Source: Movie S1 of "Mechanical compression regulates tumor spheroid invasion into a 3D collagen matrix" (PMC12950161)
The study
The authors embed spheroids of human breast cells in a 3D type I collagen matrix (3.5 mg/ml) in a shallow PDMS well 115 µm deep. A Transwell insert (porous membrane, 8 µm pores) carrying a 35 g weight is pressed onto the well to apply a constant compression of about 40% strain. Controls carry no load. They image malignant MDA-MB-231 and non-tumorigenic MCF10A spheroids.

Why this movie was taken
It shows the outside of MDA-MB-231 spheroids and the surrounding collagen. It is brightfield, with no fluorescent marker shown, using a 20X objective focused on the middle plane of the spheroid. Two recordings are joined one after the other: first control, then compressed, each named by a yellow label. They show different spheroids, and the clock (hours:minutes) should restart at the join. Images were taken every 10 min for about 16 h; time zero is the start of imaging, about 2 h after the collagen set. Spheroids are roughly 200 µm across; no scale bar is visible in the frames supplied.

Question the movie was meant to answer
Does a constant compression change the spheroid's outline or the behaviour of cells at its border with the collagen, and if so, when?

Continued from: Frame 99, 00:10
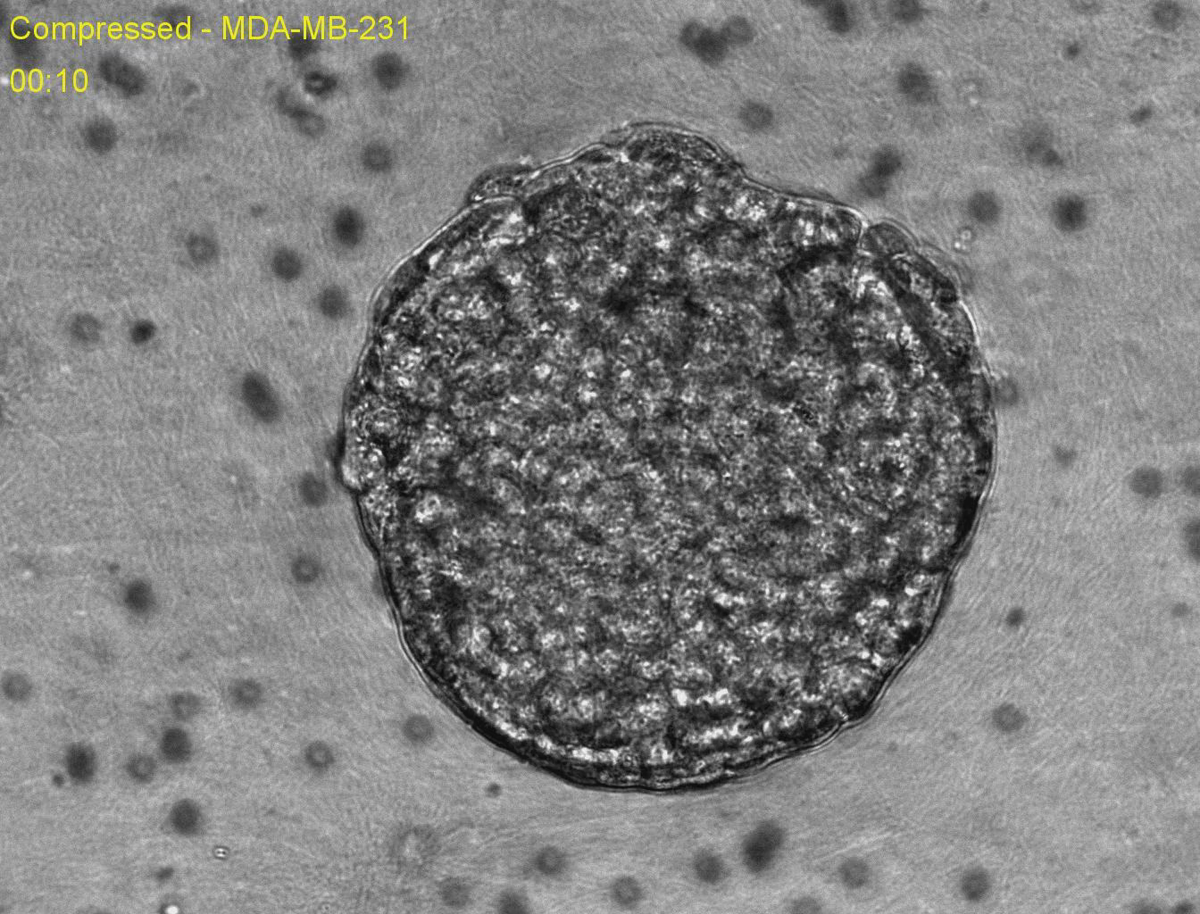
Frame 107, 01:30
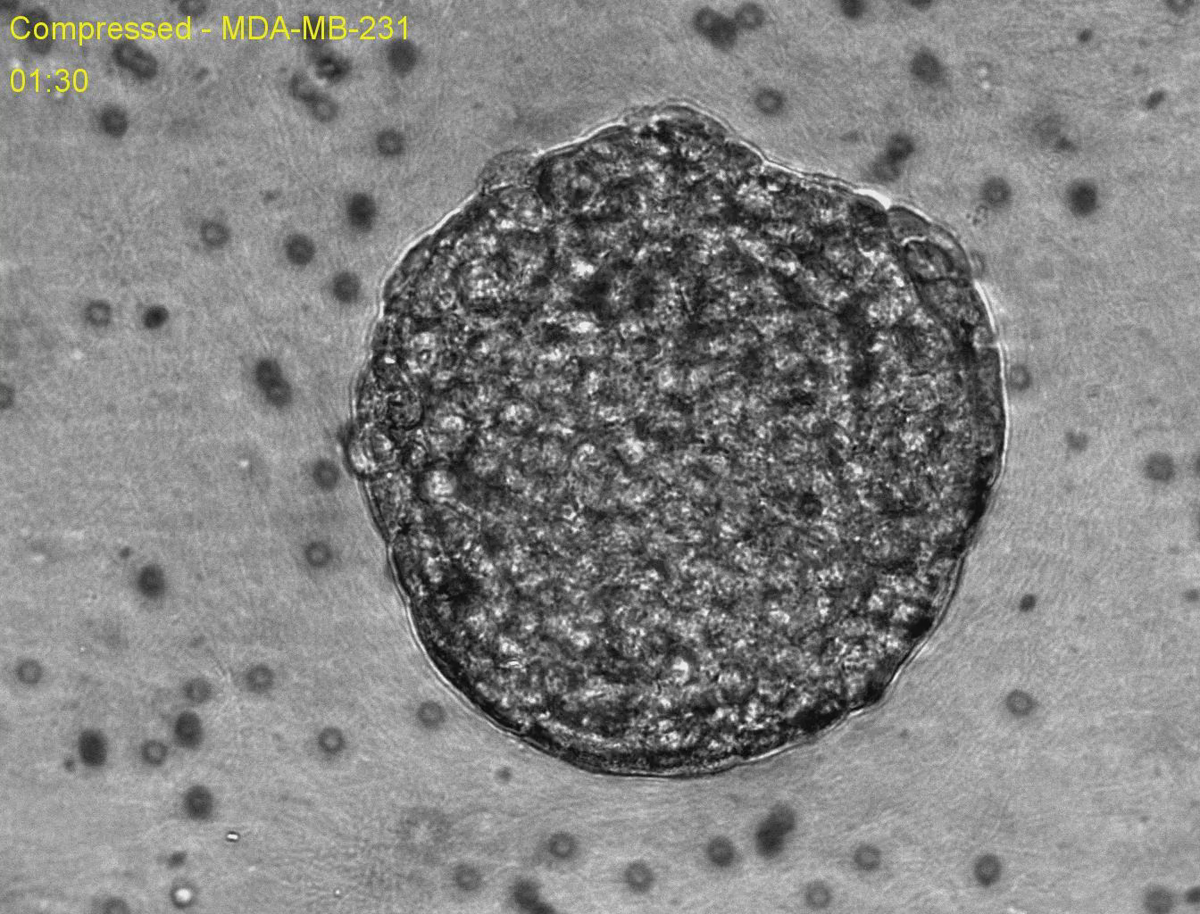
The squeezed spheroid keeps its bulk shape, but some border cells look rounder. Its width and height change by 1-2% or less, and the membrane pores drift with it, so there is still no measurable creep under the load.

The clearest change is on the upper-right shoulder. The bodies already outlined there at the start become larger, rounded and clear-edged from about 01:00, with a more open notch beside them. On the left flank the small bulge becomes rounder and protrudes perhaps 2 µm further, and the top lobe rises by a similar amount. These cells may be losing flat contact with the gel or neighbours as cortical actomyosin contracts, or they may be blebbing. Compression could promote either, but the unloaded spheroid also formed transient domes early, so this is not yet a load-specific response.

More rounded cell outlines also appear inside, so a focus shift probably contributes to the clearer outlines at the border too. The dark patch at the lower left persists, suggesting little large-scale mixing. No process or cell enters the collagen.

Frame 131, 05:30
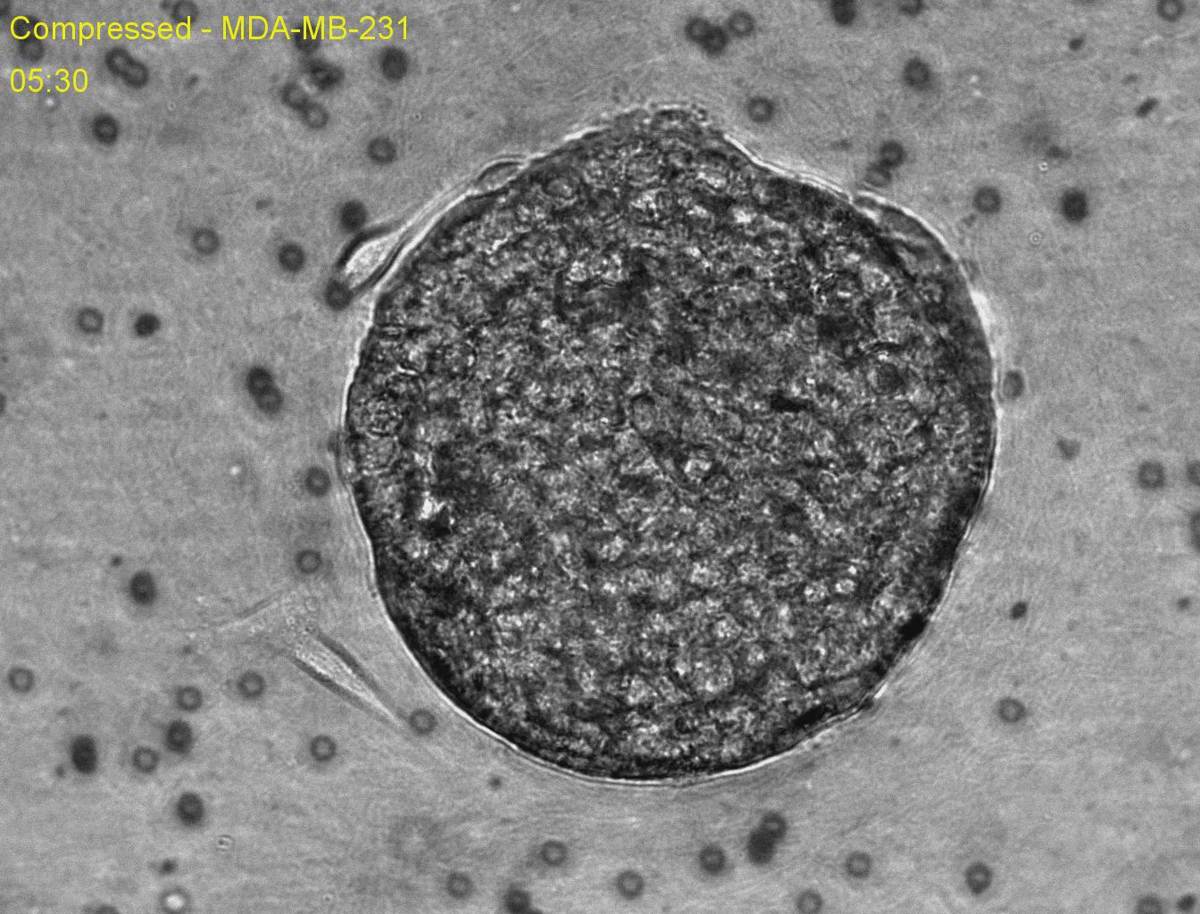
The compressed spheroid has begun to release invasive-looking cells, which the control never did in 16 hours. Short, fine spikes stand on the top lobe by 03:10. From 04:10 a broad, thin fan spreads into the gel from the lower-left border, and at 04:40 a second fan emerges a little higher on the left flank. By 05:00 the first has become a separate cell, and by 05:30 two elongated cells lie crossed in the gel: one spindle with its tail toward the spheroid and a thinner one overlapping its outer end. Each is polarised outward, as expected of cells pulling through integrins and actomyosin. A third elongated cell appears on the upper-left border at 04:50, sends a process outward and withdraws it by 05:30, still touching the mass.

The rim stays sharp and unbroken in front of the emerging fans, so these cells probably come out above or below the middle plane, perhaps along a gel interface. Their broad, flat fronts resemble cells spreading on a surface. Load may have tipped border cells toward protrusion, but this is one spheroid.

The left bulge flattens, and the shoulder's rounded bodies become a thin lens, so their rounding was temporary. Bulk size changes by about 1%, indicating that individual cells are moving out without the whole mass spreading.

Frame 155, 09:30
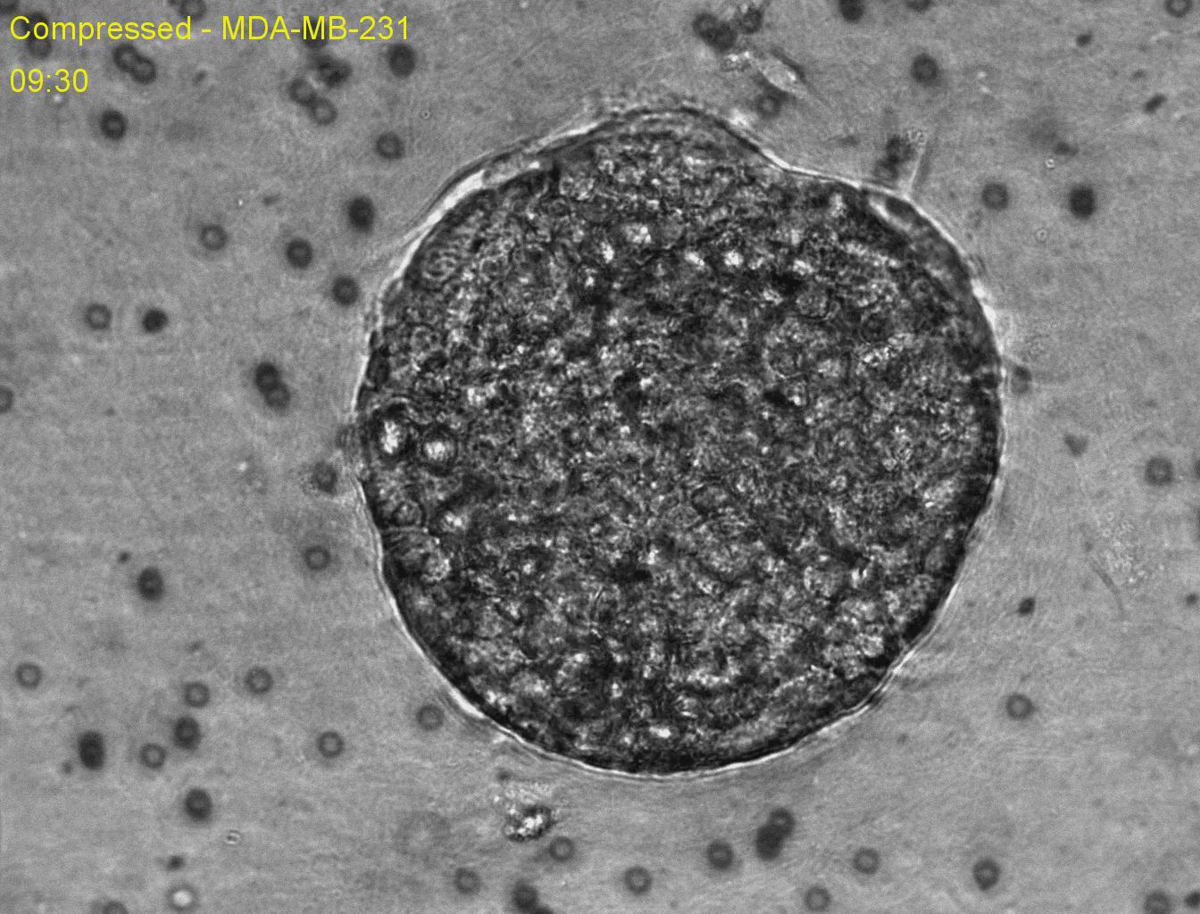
The compressed spheroid is now shedding cells repeatedly, at several border sites, so the first escape was not a one-off. On the left, the two elongated cells migrate outward at roughly 50-60 µm/h and leave the field by about 08:50. One pulls in its long tail at 06:40, jumps outward by almost 30 µm in ten minutes as a round body, then spreads again as a broad front, as a stretched cell does when its rear grip fails. In 3.5 mg/ml collagen these cells have been measured at about 16 µm/h (PMC3711811), which supports the guess that some crawl along a gel interface. By 07:40 a broad granular cell leaves the right flank and fine processes rise by the top notch, where a cell rounds at 08:50 and respreads by 09:30.

The lower border gives the clearest exit. A bright, rounded body moves to the rim, emerges at 08:00, and is joined to the mass by a thin sheet at 08:50; it stands about 20 µm clear by 09:30. Its compact, granular form could mean amoeboid movement or a dying, shed cell.

The upper-left elongated cell instead stays flattened against the mass. Retained border cells keep the rim nearly closed, and the spheroid's width is unchanged within about 1%, so loosening remains local. Sustained load probably favours protrusion and weaker attachment, but brightfield cannot show the pathway.

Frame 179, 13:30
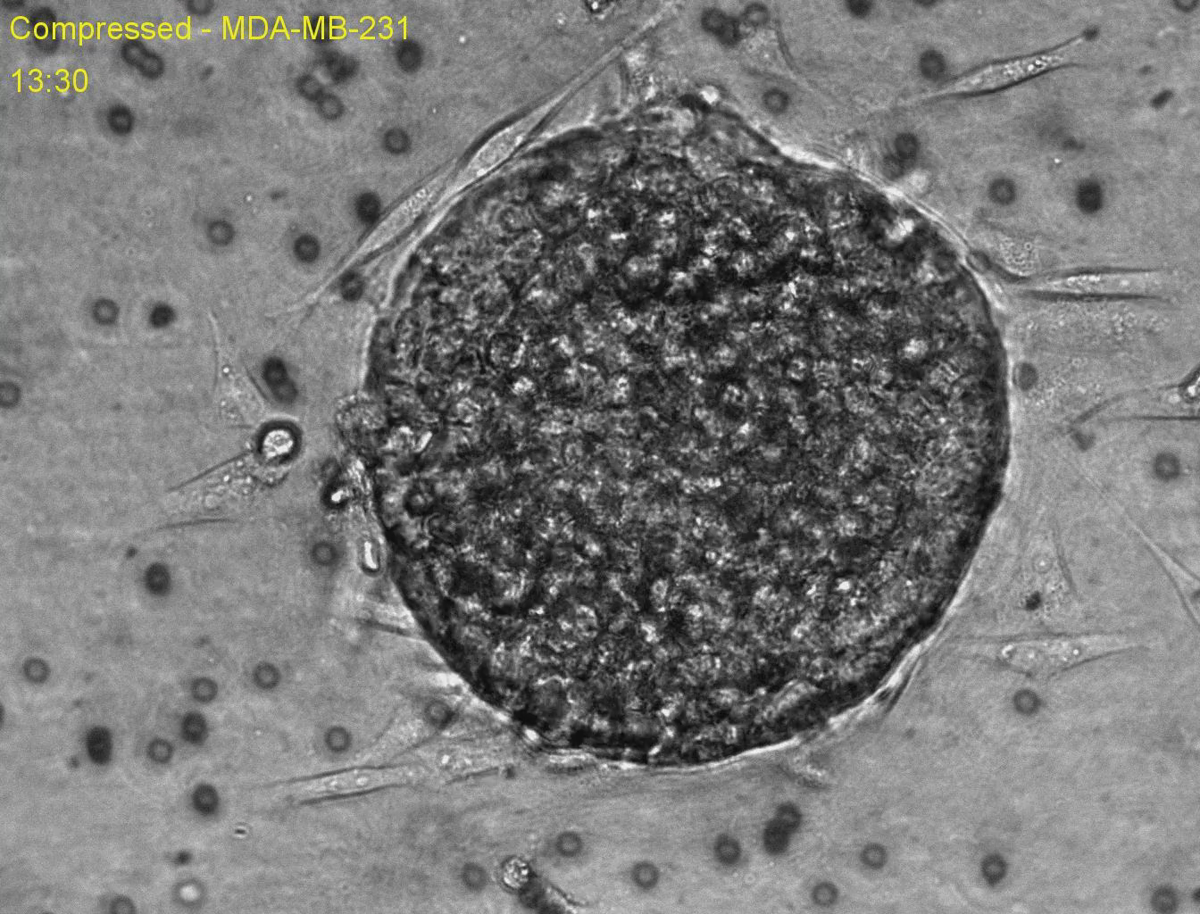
The compressed spheroid has moved from sporadic shedding to invasion around most of its border, with roughly a dozen elongated cells now in the surrounding gel. Most leave singly as bipolar spindles, the mesenchymal form expected of cells pulling on collagen through integrins and actomyosin.

The left flank gives the best view of an exit. From 10:10 a broad cell repeatedly extends and withdraws its front while attached to a small, bright, rounded body at the rim. Between 11:20 and 11:30 both spring 25-30 µm outward as a rounded pair, as if a rear attachment under tension had let go. The larger member respreads into a tapered cell by 12:10, whereas the bright one stays round and may be damaged or dying; the pair then stalls. At the upper right another spindle travels outward at very roughly 10-15 µm/h, slower than the earlier escapees.

At the upper left, elongated cells align end to end along the border, probably guided by a fibre or gel interface. The lower rounded body moves further out and at 12:20 spreads into a flat, granular cell with radiating processes, so it was alive.

The core's width is essentially unchanged, so shedding has not dissolved the mass. Sustained load probably promotes detachment, but ongoing escape could also feed itself by opening tracks.

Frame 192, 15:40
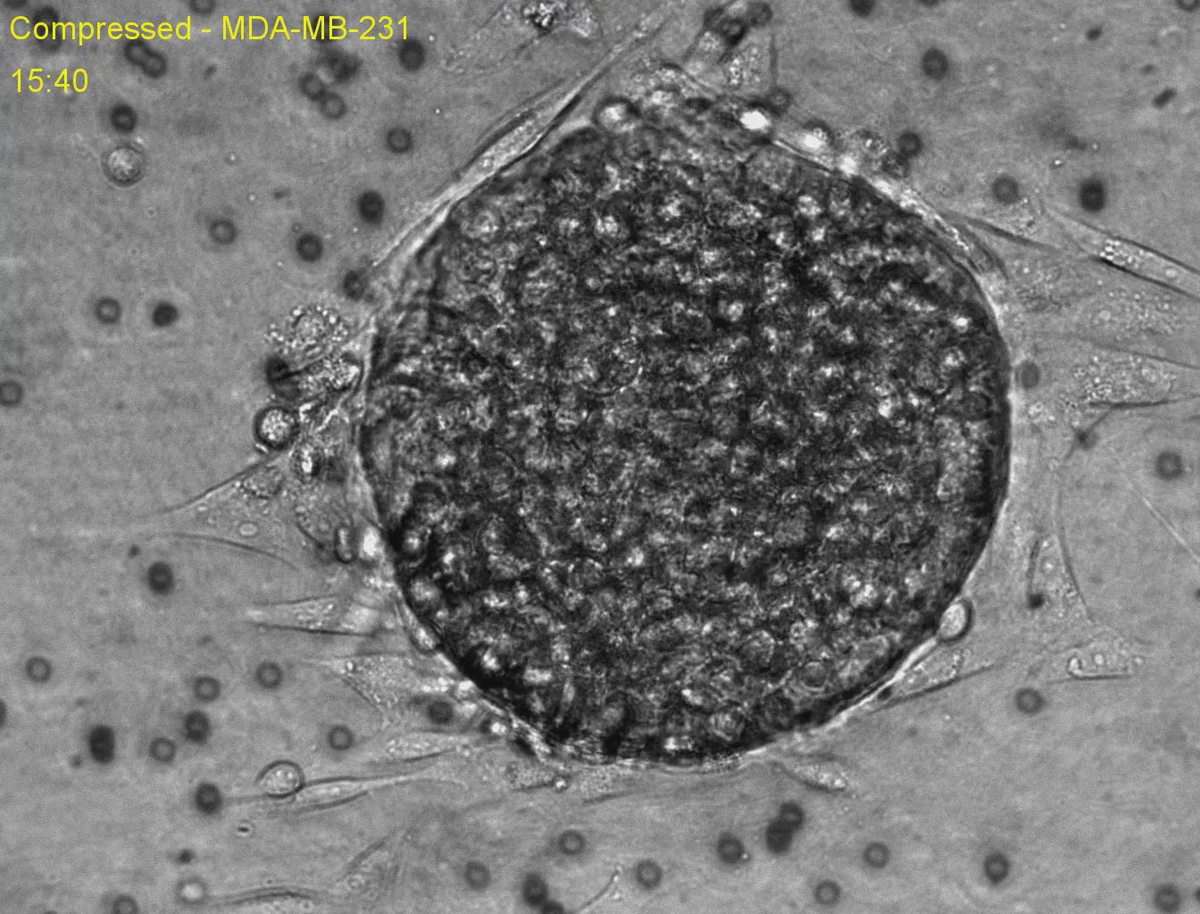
The compressed spheroid is still releasing cells, and exit sites now crowd its flanks. On the lower left, several tapered cells fan outward side by side, which may mean that later cells exploit loosened or digested gel. On the left, the respread member of the earlier pair holds its place as a broad, fan-shaped cell with a long pointed process. Faint lines ahead of it could be strained collagen or very thin protrusions.

Escaped cells switch shape readily. A left-side spindle migrates outward at roughly 45 µm/h until 15:20, and by 15:30 it has rounded up further along its path. The study's paired fluorescence recording follows it as one labelled cell through this change, so it is an MDA-MB-231 cell that rounded, either because its rear grip failed or to enter mitosis; no division follows by 15:40. Below the mass, a cell that is rounded at 14:50 to 15:10 is drawn out into a spindle by 15:30.

Not every exit looks healthy. Border cells bulging on the left become a granular, blebby cluster by 14:10 to 14:20 that persists, and the bright round body beside it never spreads, suggesting damage. Rounded cells also line the upper-right shoulder from about 14:40, perhaps loosening before release. Overall width of the core stays within about 2%, so it remains cohesive.

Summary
Border cells of an MDA-MB-231 spheroid are held by weak cohesion and gel confinement, and drawn out by protrusion and traction on collagen. In the unloaded spheroid, holding forces won for 16 hours. It widened by about 7%, though focus drift may contribute. Its rim smoothed until about 05:40, then became active from about 07:00, with knobs, spikes and one process that reached about 35 µm before disappearing by 13:40. By 16:00 its upper-left flank was ragged, but no cell had invaded.

The compressed spheroid began smooth and almost closed. Some border cells looked rounder around 01:00-01:30, fine spikes stood on its top lobe by 03:10, and broad, thin fans spread from its left side at 04:10 and 04:40. One cell was free by 05:00 and two lay in the gel by 05:30. Exits followed at several sites by 09:30 and around most of the border by 13:30, and cells crowded the flanks at 15:40. Most were spindle or fan-shaped, though several rounded abruptly and some of these respread. The core's width stayed within about 2%, so cells left individually while the mass remained cohesive. Integrin grip, actomyosin pulling and collagen digestion probably drive exit, but none was visualised.

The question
Partly. The compressed border changed from a smooth, nearly closed rim (00:00) to one sending out cells (04:10-05:30), then surrounded by them (13:30-15:40). The control at 09:40 and 16:00 showed only buds, spikes and local loosening. Under load, the outline of the core itself changed little; the main response was border-cell protrusion and escape, starting just over four hours into imaging. The study's compressed MCF10A spheroid kept a closed border for the same time, so load alone does not free cells from every spheroid. The contrast is strong, but there is one spheroid per condition, the compressed one was about 17% wider at the start, and loading preceded the first frame. The movie therefore supports an effect of compression without proving cause, and cannot give the true delay from loading or the mechanism.

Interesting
1. Escape lagged hours behind load, with no measurable bulk creep. This could reflect slow changes in adhesion, protease or gene expression, or simply travel time into view. In other work, a constant weight raised MDA-MB-231 invasion and matrix degradation through the channel Piezo1 (PMC8722159). The lag after imaging began is clear; its cause is uncertain. Test by imaging from load onset, releasing load at set times, and inhibiting Piezo1, transcription or MMPs.

2. The first escaped cells moved at roughly 50-60 µm/h, against about 16 µm/h measured for these cells inside 3.5 mg/ml collagen (PMC3711811). They also emerged as broad, flat fans past a still-sharp rim. They may be crawling along a membrane or PDMS interface instead of through collagen. I am moderately confident, although a later spindle moved at only 10-15 µm/h, as if within the gel. Test with confocal z-stacks, collagen reflection imaging, and a load that leaves gel between spheroid and surfaces.

3. Unloaded cells also protruded, but withdrew or stalled, whereas loaded cells at 06:40 and 11:30 sprang outward by almost 30 µm within ten minutes, as if a rear attachment had failed. Load may therefore favour commitment to exit, or rear release, more than the start of protrusion. Confidence is low, given one spheroid each and a fragmenting process as an alternative. Test by tracking labelled actin and nuclei in many spheroids, scoring protrusion lifetime and rear detachment with and without load.

